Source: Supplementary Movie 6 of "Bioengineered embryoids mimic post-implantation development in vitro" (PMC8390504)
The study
The authors grow mouse embryonic stem cells (ESCs) into epiblast-like (EPI) aggregates and trophoblast stem cells (TSCs) into separate aggregates in hydrogel microwells. At 72-75 h they place one of each together in a low-attachment U-bottom well in serum-free N2B27 medium, forming an "EpiTS embryoid". They vary aggregate size, EPI epithelial architecture (with or without Matrigel) and signalling.

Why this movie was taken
It is paired with Movie 5 to compare embryoids from epithelialized and non-epithelialized EPI aggregates. The legend lists this one as non-epithelialized, 100 ESC/100 TSC per well, until 160 h; the printed clock instead runs from 98 to 186 h, so the exact condition is not fully certain. Single panel: brightfield in grey, T/Bra:mCherry reporter in red, GFP-labelled TSCs in green; the unlabelled part is the EPI compartment. Images every 2 h, clock in hours of culture. Scale bar 200 µm. The first frame has a smaller field with a black border.

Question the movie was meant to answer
When and where, if at all, is T/Bra expressed, and how does the embryoid's shape behave over time?

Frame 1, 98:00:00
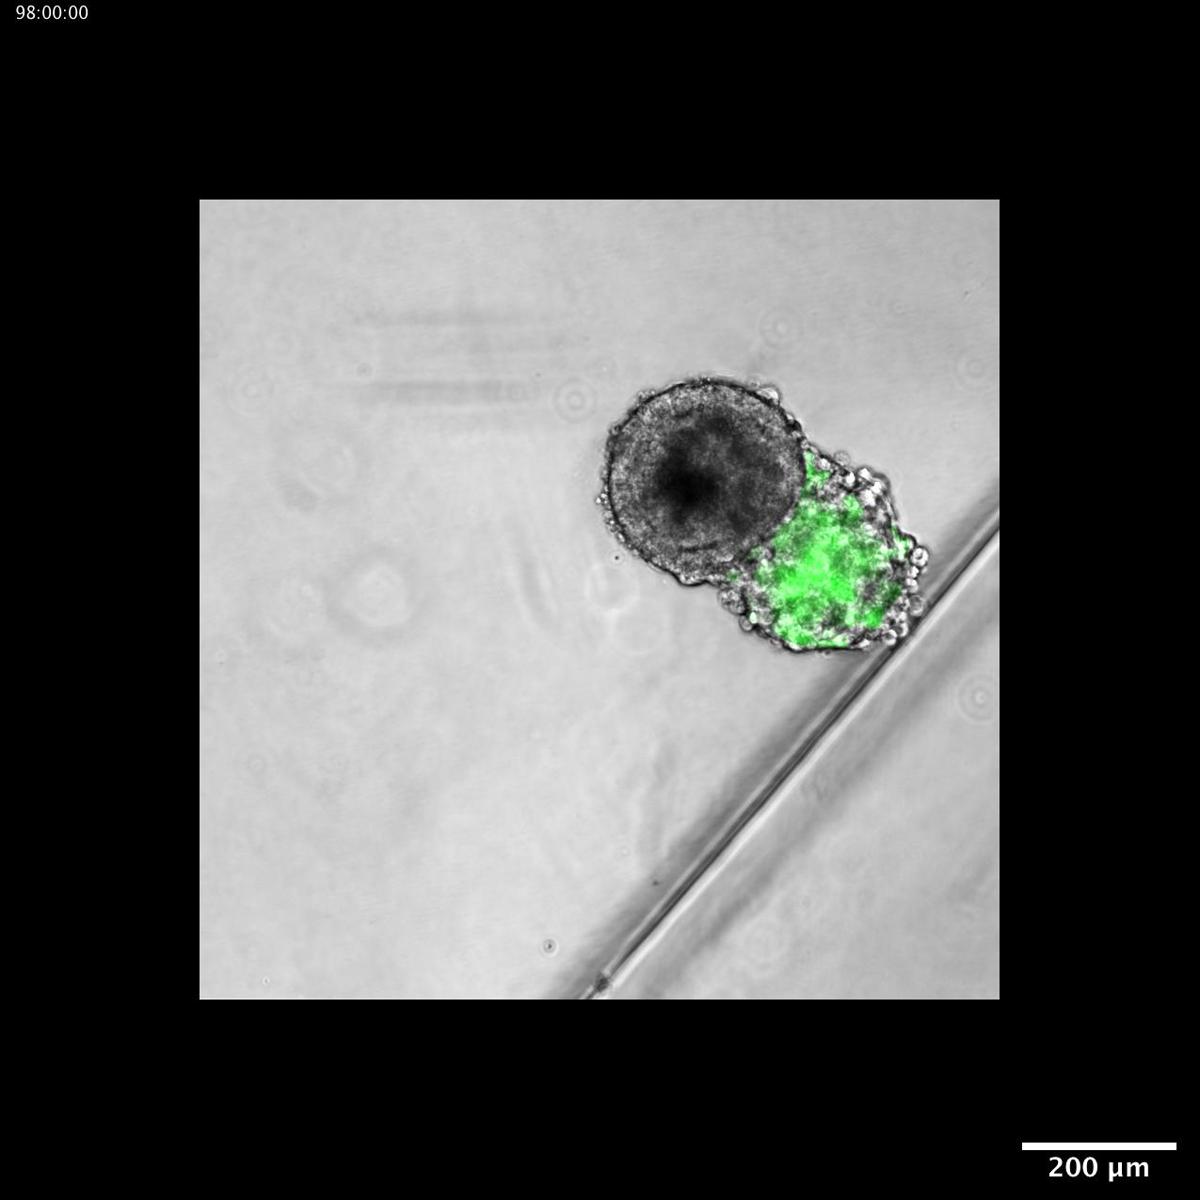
The EpiTS embryoid rebuilds a contact that patterns the early mouse embryo, with an epiblast-like ball of pluripotent cells joined to trophoblast stem cells standing in for extraembryonic ectoderm. In the embryo, extraembryonic ectoderm supplies BMP4 and helps activate Nodal, while epiblast Nodal and Wnt signalling reinforce the response. T/Bra then comes on at the posterior, first near that boundary, marking the primitive streak and nascent mesoderm. No visceral endoderm was added here, so the usual anterior source of Wnt and Nodal inhibitors is probably missing. The movie asks whether trophoblast contact is enough to localise T/Bra and whether the tissue then elongates.

About a day after assembly, the two aggregates adhere across a broad interface but have not mixed: GFP stays on the trophoblast side. The EPI compartment is a compact, nearly round ball about 260 µm across, its smooth outline suggesting strong cohesion and surface tension. Its dark core could be dense, thick tissue or dying cells, and brightfield cannot settle whether it is epithelialized. The TSCs are looser, with rounded cells at their surface, some perhaps being shed, and patchy GFP. No T/Bra:mCherry is visible, so the only evident asymmetry is the one imposed by joining the aggregates.

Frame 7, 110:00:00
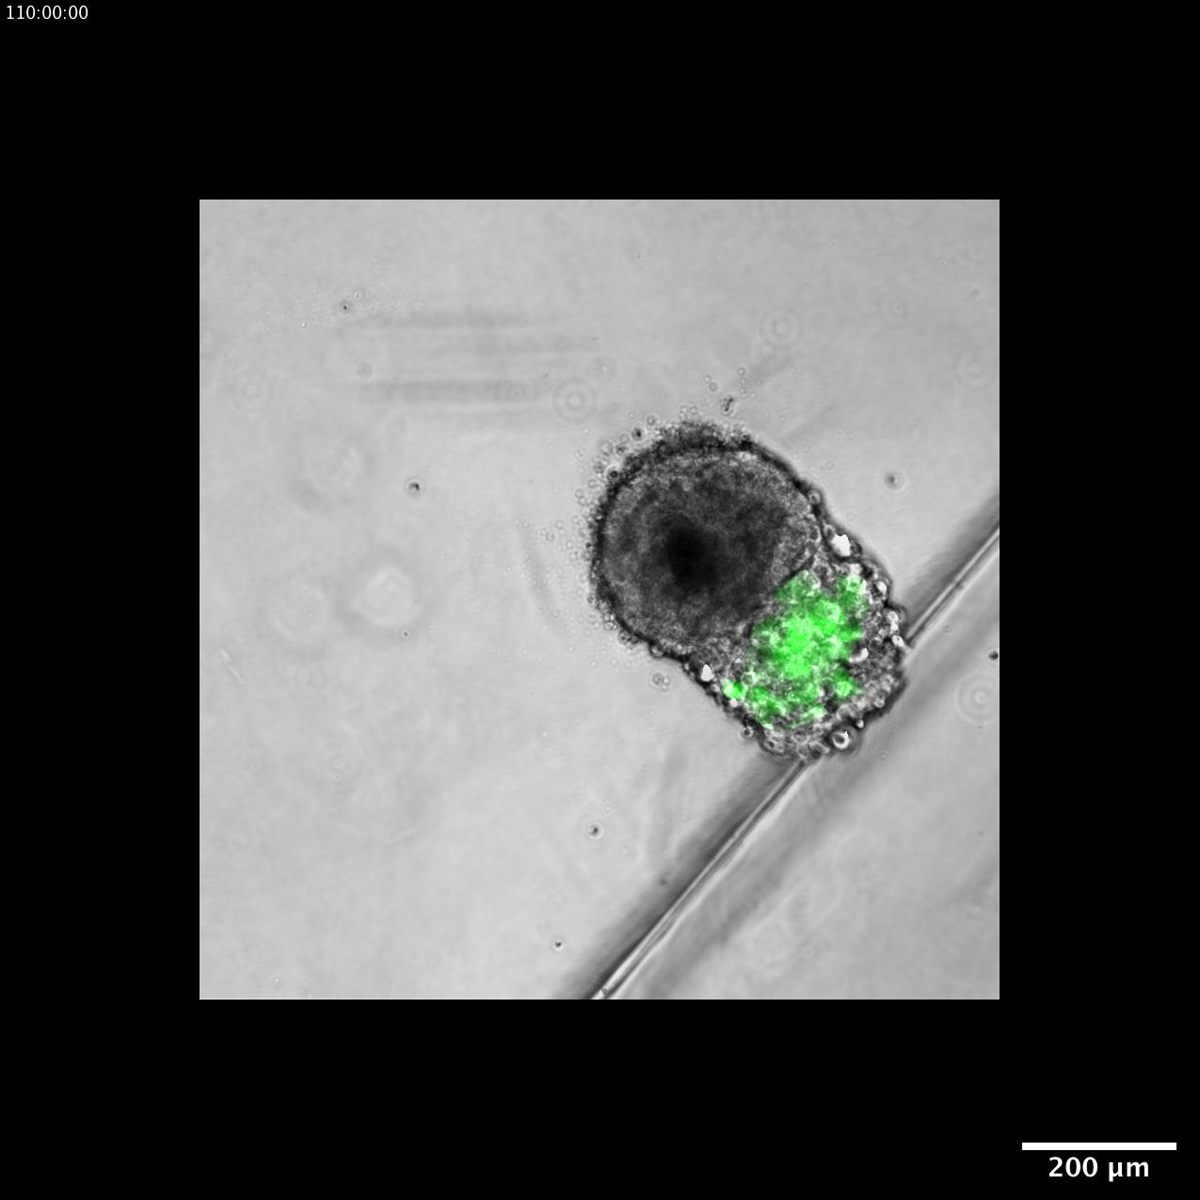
The two compartments are moving from touching aggregates toward one mechanically continuous body. The notch at their junction fills in over the 12 hours, giving a capsule-like outline, as expected if adhesion and cortical tension favour a larger shared interface and a smaller free surface. They still do not intermix visibly: GFP stays on the trophoblast side, so fusion of the outline has not erased tissue identity. GFP-negative cells flank the GFP-rich core, including near the filled-in junction. They could be TSCs with weak reporter expression or spreading EPI cells; these frames cannot distinguish them.

The EPI compartment widens gradually to roughly 290 µm, probably through proliferation, although some flattening could contribute. Its free pole gains a ragged rim and a halo of small particles, suggesting cell shedding or death there. T/Bra:mCherry remains undetectable, so the contact, now more than a day old, has not yet produced a visible T/Bra response, and this rounding and growth precede any reported mesoderm patterning.

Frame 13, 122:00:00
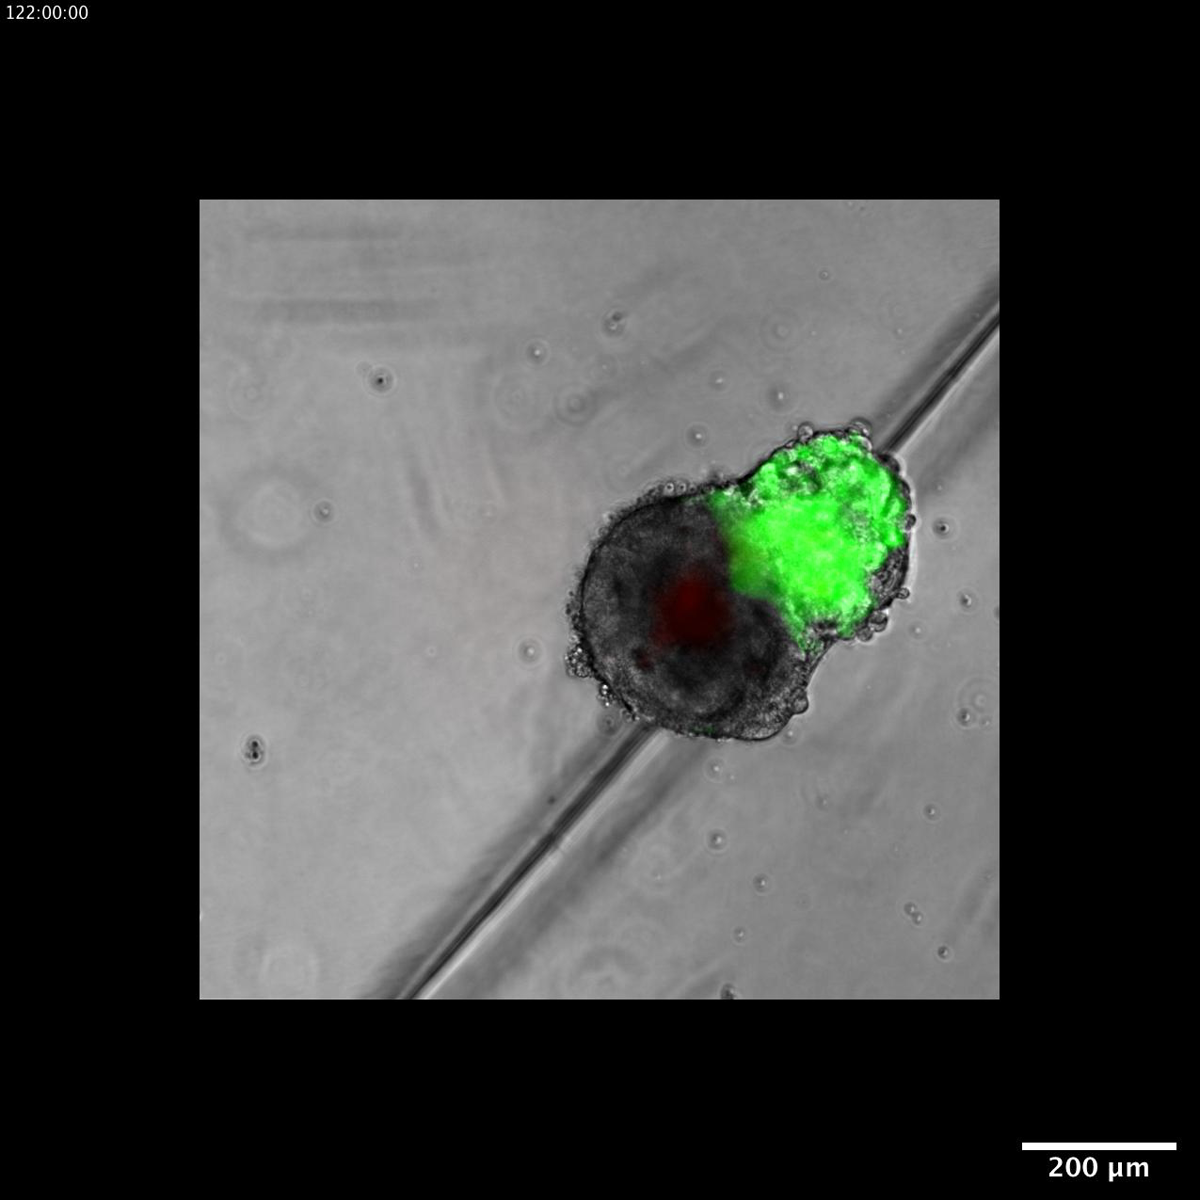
The EPI compartment keeps growing, from about 295 to 330-340 µm across, probably by proliferation, and it no longer merges smoothly with the trophoblast. From about 116 h it bulges beside the junction with a clear, smooth rim, and a notch returns. The capsule outline I read as progressive mechanical merging was therefore temporary: EPI growth or cohesion now outweighs the rounding of the joint.

Red-channel signal is first displayed at 122 h, as a diffuse patch over the dense EPI core, offset from the trophoblast interface, but its onset cannot be dated from that. Within the same 2 h the embryoid turns, debris vanishes, the GFP-positive area doubles and faint red signal appears inside the trophoblast too. Another well on the same clock (Movie 7) shows the same brightfield and GFP step, so handling plus new imaging settings explain much of it, and weak earlier T/Bra could have been hidden. Autofluorescence from dying core cells is equally plausible; a signal that later moves or polarises would favour T/Bra.

GFP now fills nearly the whole trophoblast side, so many flanking cells I could not assign were probably weakly labelled TSCs. The compartments still remain largely separate.

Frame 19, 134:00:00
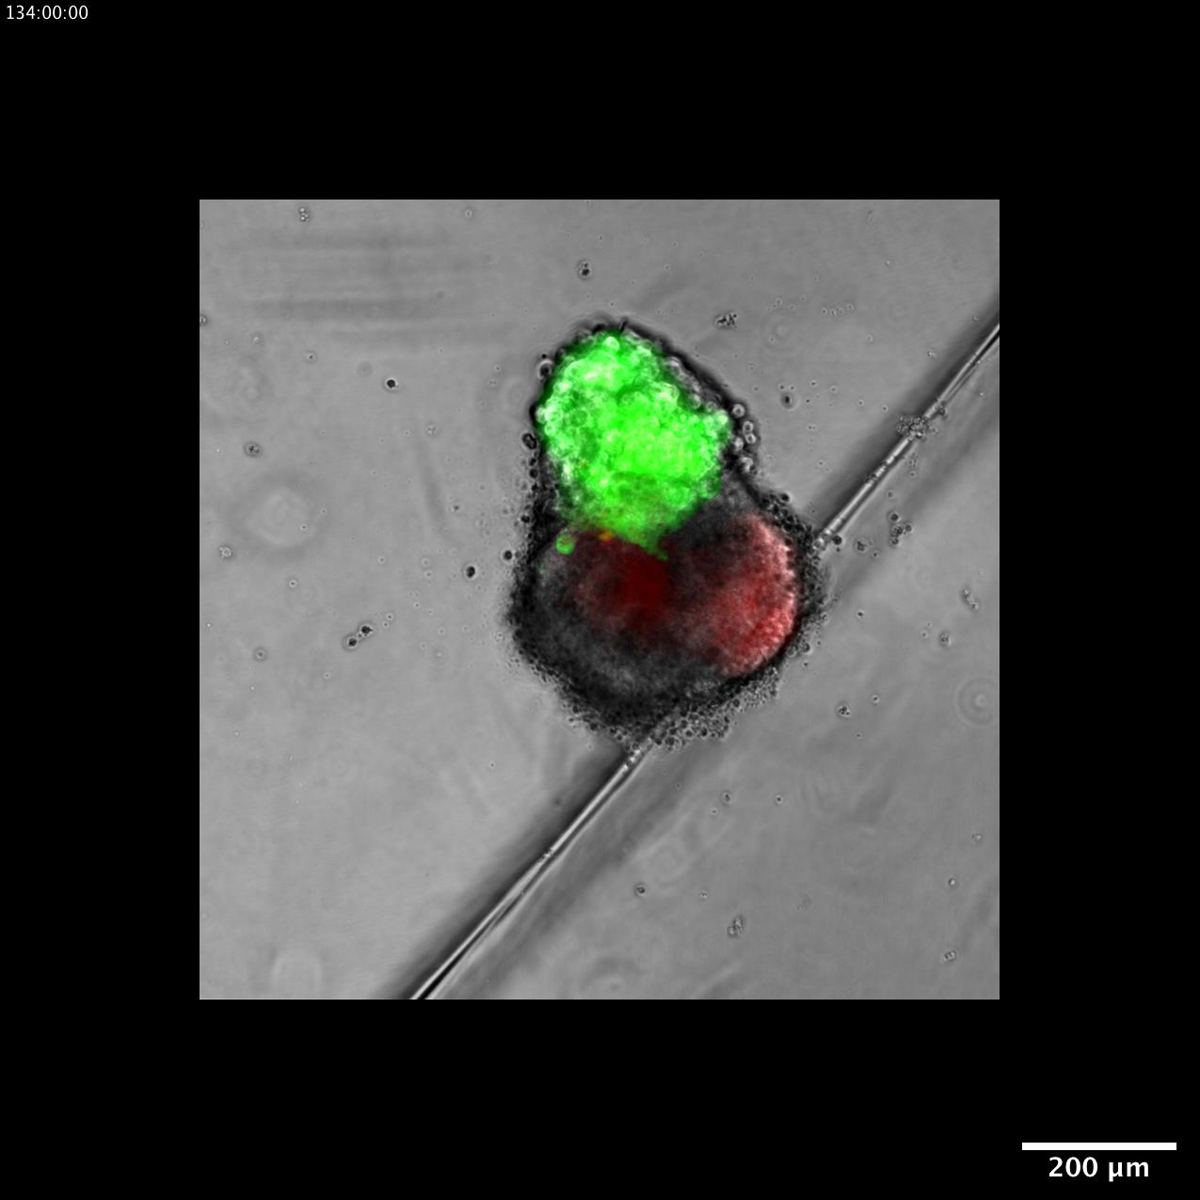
The EPI compartment breaks symmetry around its sides: T/Bra:mCherry comes on in one flank only. A barely detectable patch at 126 h is clear by 128 h, brightens steadily and by 134 h forms a grainy, cell-scale crescent along the margin, reaching toward the trophoblast shoulder. mCherry needs time to mature, so T/Bra transcription probably began earlier. Allowing for the embryoid's turn by 124 h, this is plausibly the flank that bulged beside the junction.

Trophoblast BMP4 feeding into EPI Wnt and Nodal could explain activation, but contact alone does not explain why one side responds. Local feedback amplifying small differences is a reasonable guess, since visceral endoderm was not added and gastruloids polarise T/Bra with no extraembryonic tissue at all (PMC5702072).

I would now date clear T/Bra onset to 126-128 h. The core signal dips by about a quarter after 122 h, then nearly doubles between 126 and 134 h while staying diffuse, so it rises alongside the flank; it may be accumulating autofluorescence or deep, blurred T/Bra. The EPI broadens without evident elongation and sheds many more small cells or fragments, suggesting death at its surface.

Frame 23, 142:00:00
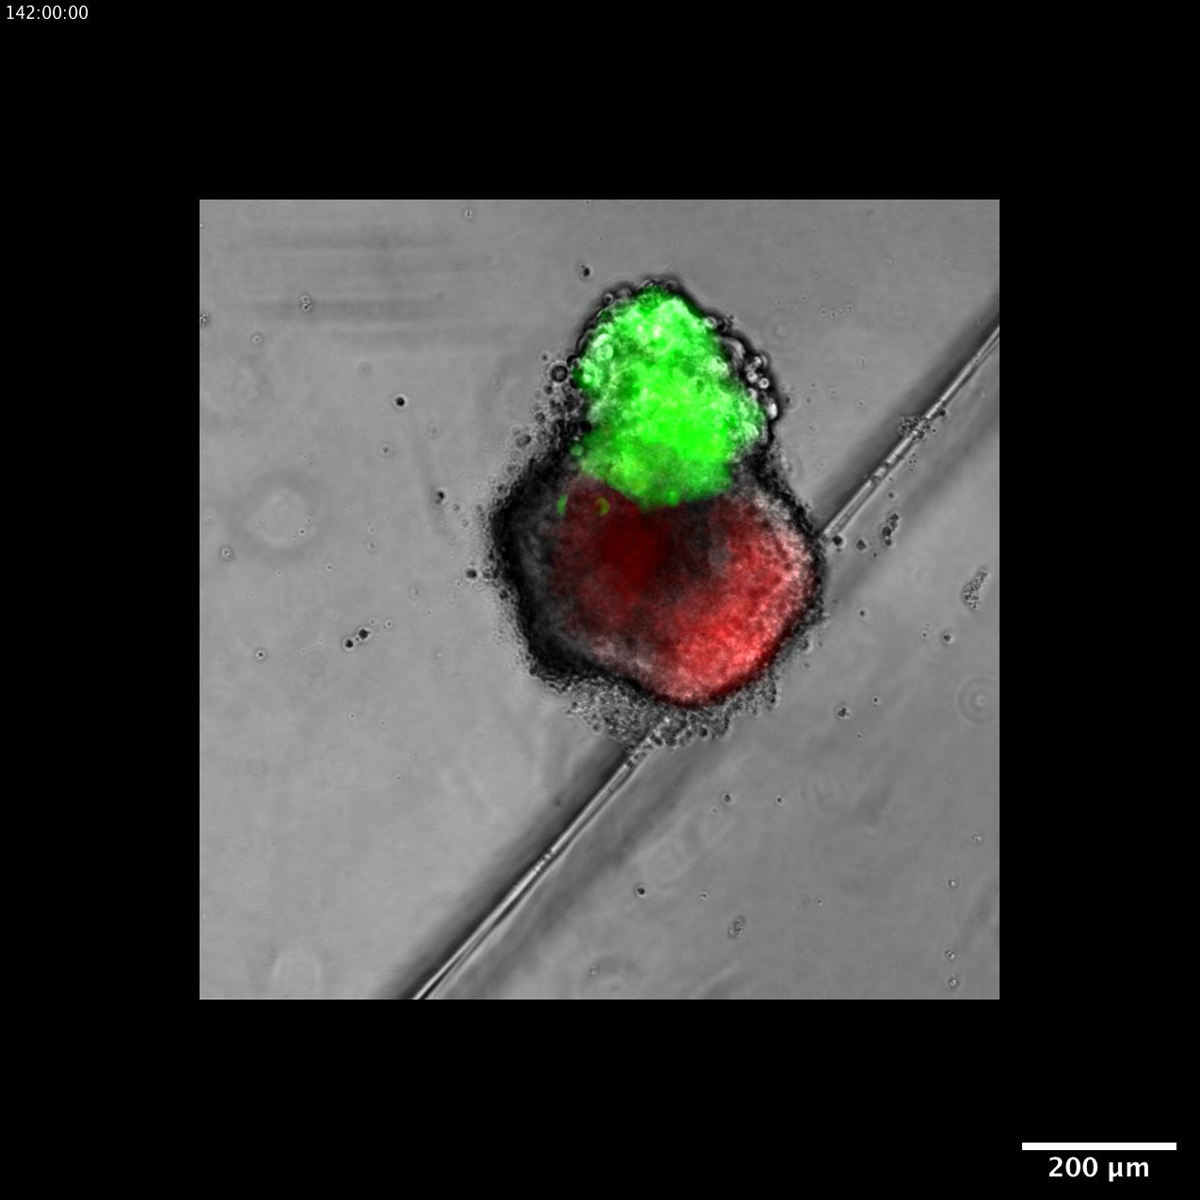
The EPI compartment is consolidating a one-sided T/Bra domain whose strongest expression has moved away from the trophoblast. The marginal crescent broadens inward and extends along the free edge, most clearly by 136-140 h, until the brightest mCherry lies in the flank's distal part near the free pole. A slight turn of the embryoid contributes, but the domain also genuinely enlarges. Neighbouring cells may be switching on T/Bra through Wnt/Nodal relay, or T/Bra cells may be dividing or moving; 2 h sampling cannot separate these. The distal maximum argues against a simple response graded by distance from trophoblast, though contact may still have triggered it.

Shape follows the same asymmetry: the T/Bra side rounds into a smooth lobe, set off by a shallow dent at the free pole where shed cells collect. This is perhaps an early protrusion, but not yet elongation. The core brightens only about 15% while the flank's peak rises about 60%, which still allows autofluorescence. Dim signal nevertheless spreads beyond the core through the EPI beside the trophoblast, toward the opposite shoulder, so weak T/Bra there, or light scattered from the flank, is possible. A few GFP-positive cells or fragments sit just inside the EPI side, so separation is not absolute.

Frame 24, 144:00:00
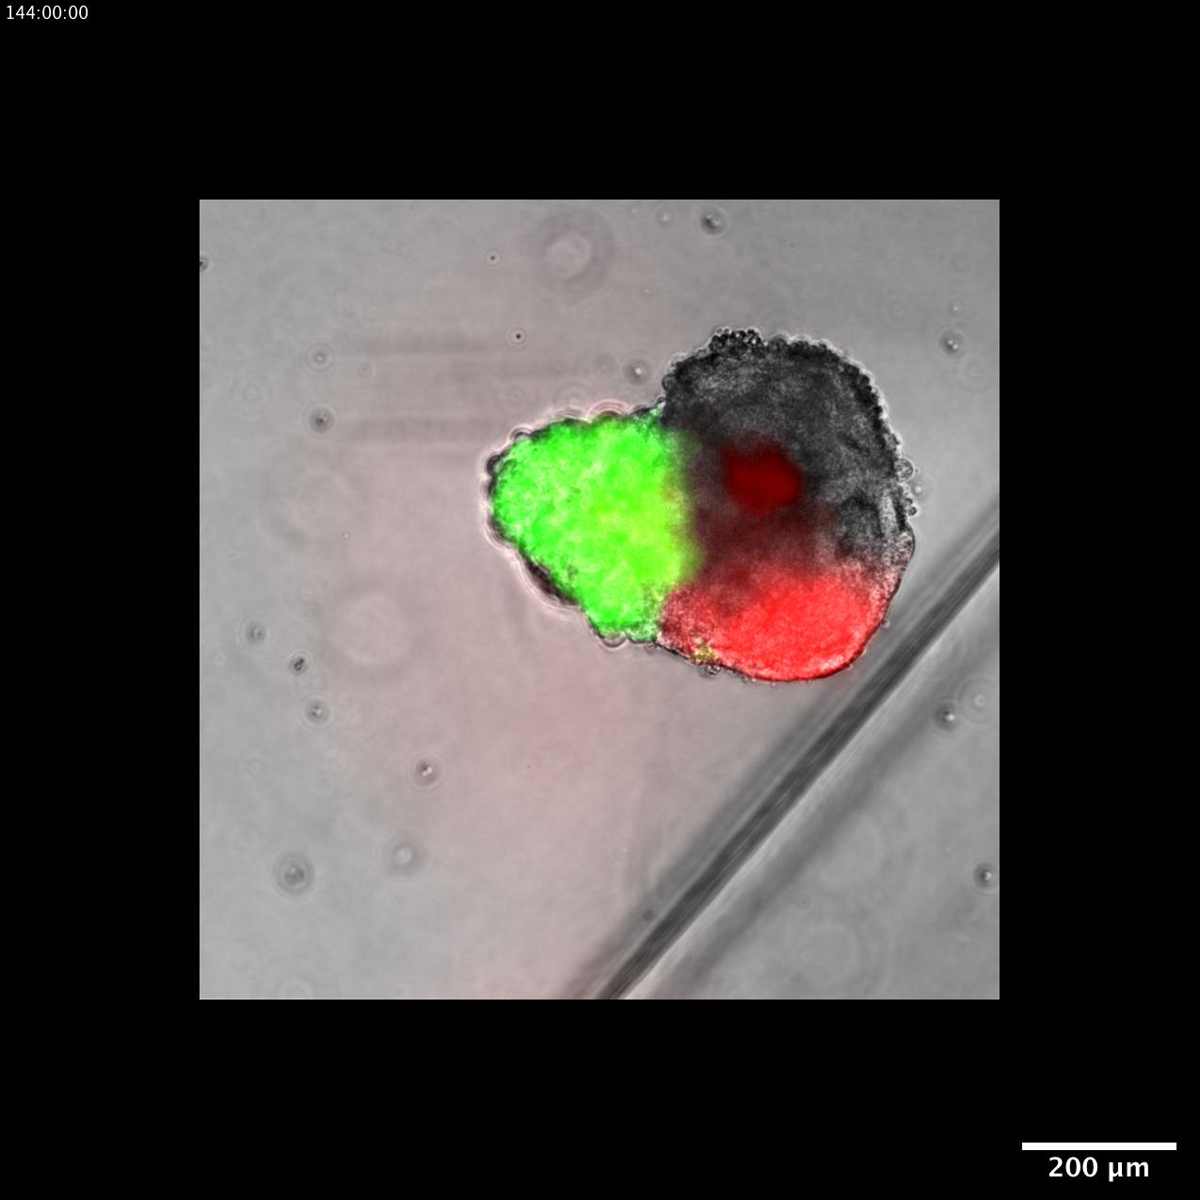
The embryoid keeps its one-sided T/Bra pattern when turned over, so the asymmetry belongs to the tissue and not to the viewing angle. The T/Bra flank has switched sides relative to the trophoblast-EPI axis, which a flat rotation cannot do. This flip and the abrupt loss of shed cells point to handling, probably a medium change. T/Bra now fills a dense flank cap, strongest away from the junction but reaching it more weakly. Its brighter signal may be partly the new view and higher background, so I would not call it a 2 h surge.

Removal of debris exposes a surface difference: the T/Bra flank is smooth and taut, while rounded cells stud the T/Bra-negative rim. Higher cohesion in the T/Bra domain could explain this, as could unequal death or shedding. The EPI remains about 450 µm across, without clear new elongation.

The core signal is now a compact patch about 100 µm wide, separate from the cap's maximum though linked by dim signal, still probably autofluorescence from dying cells.

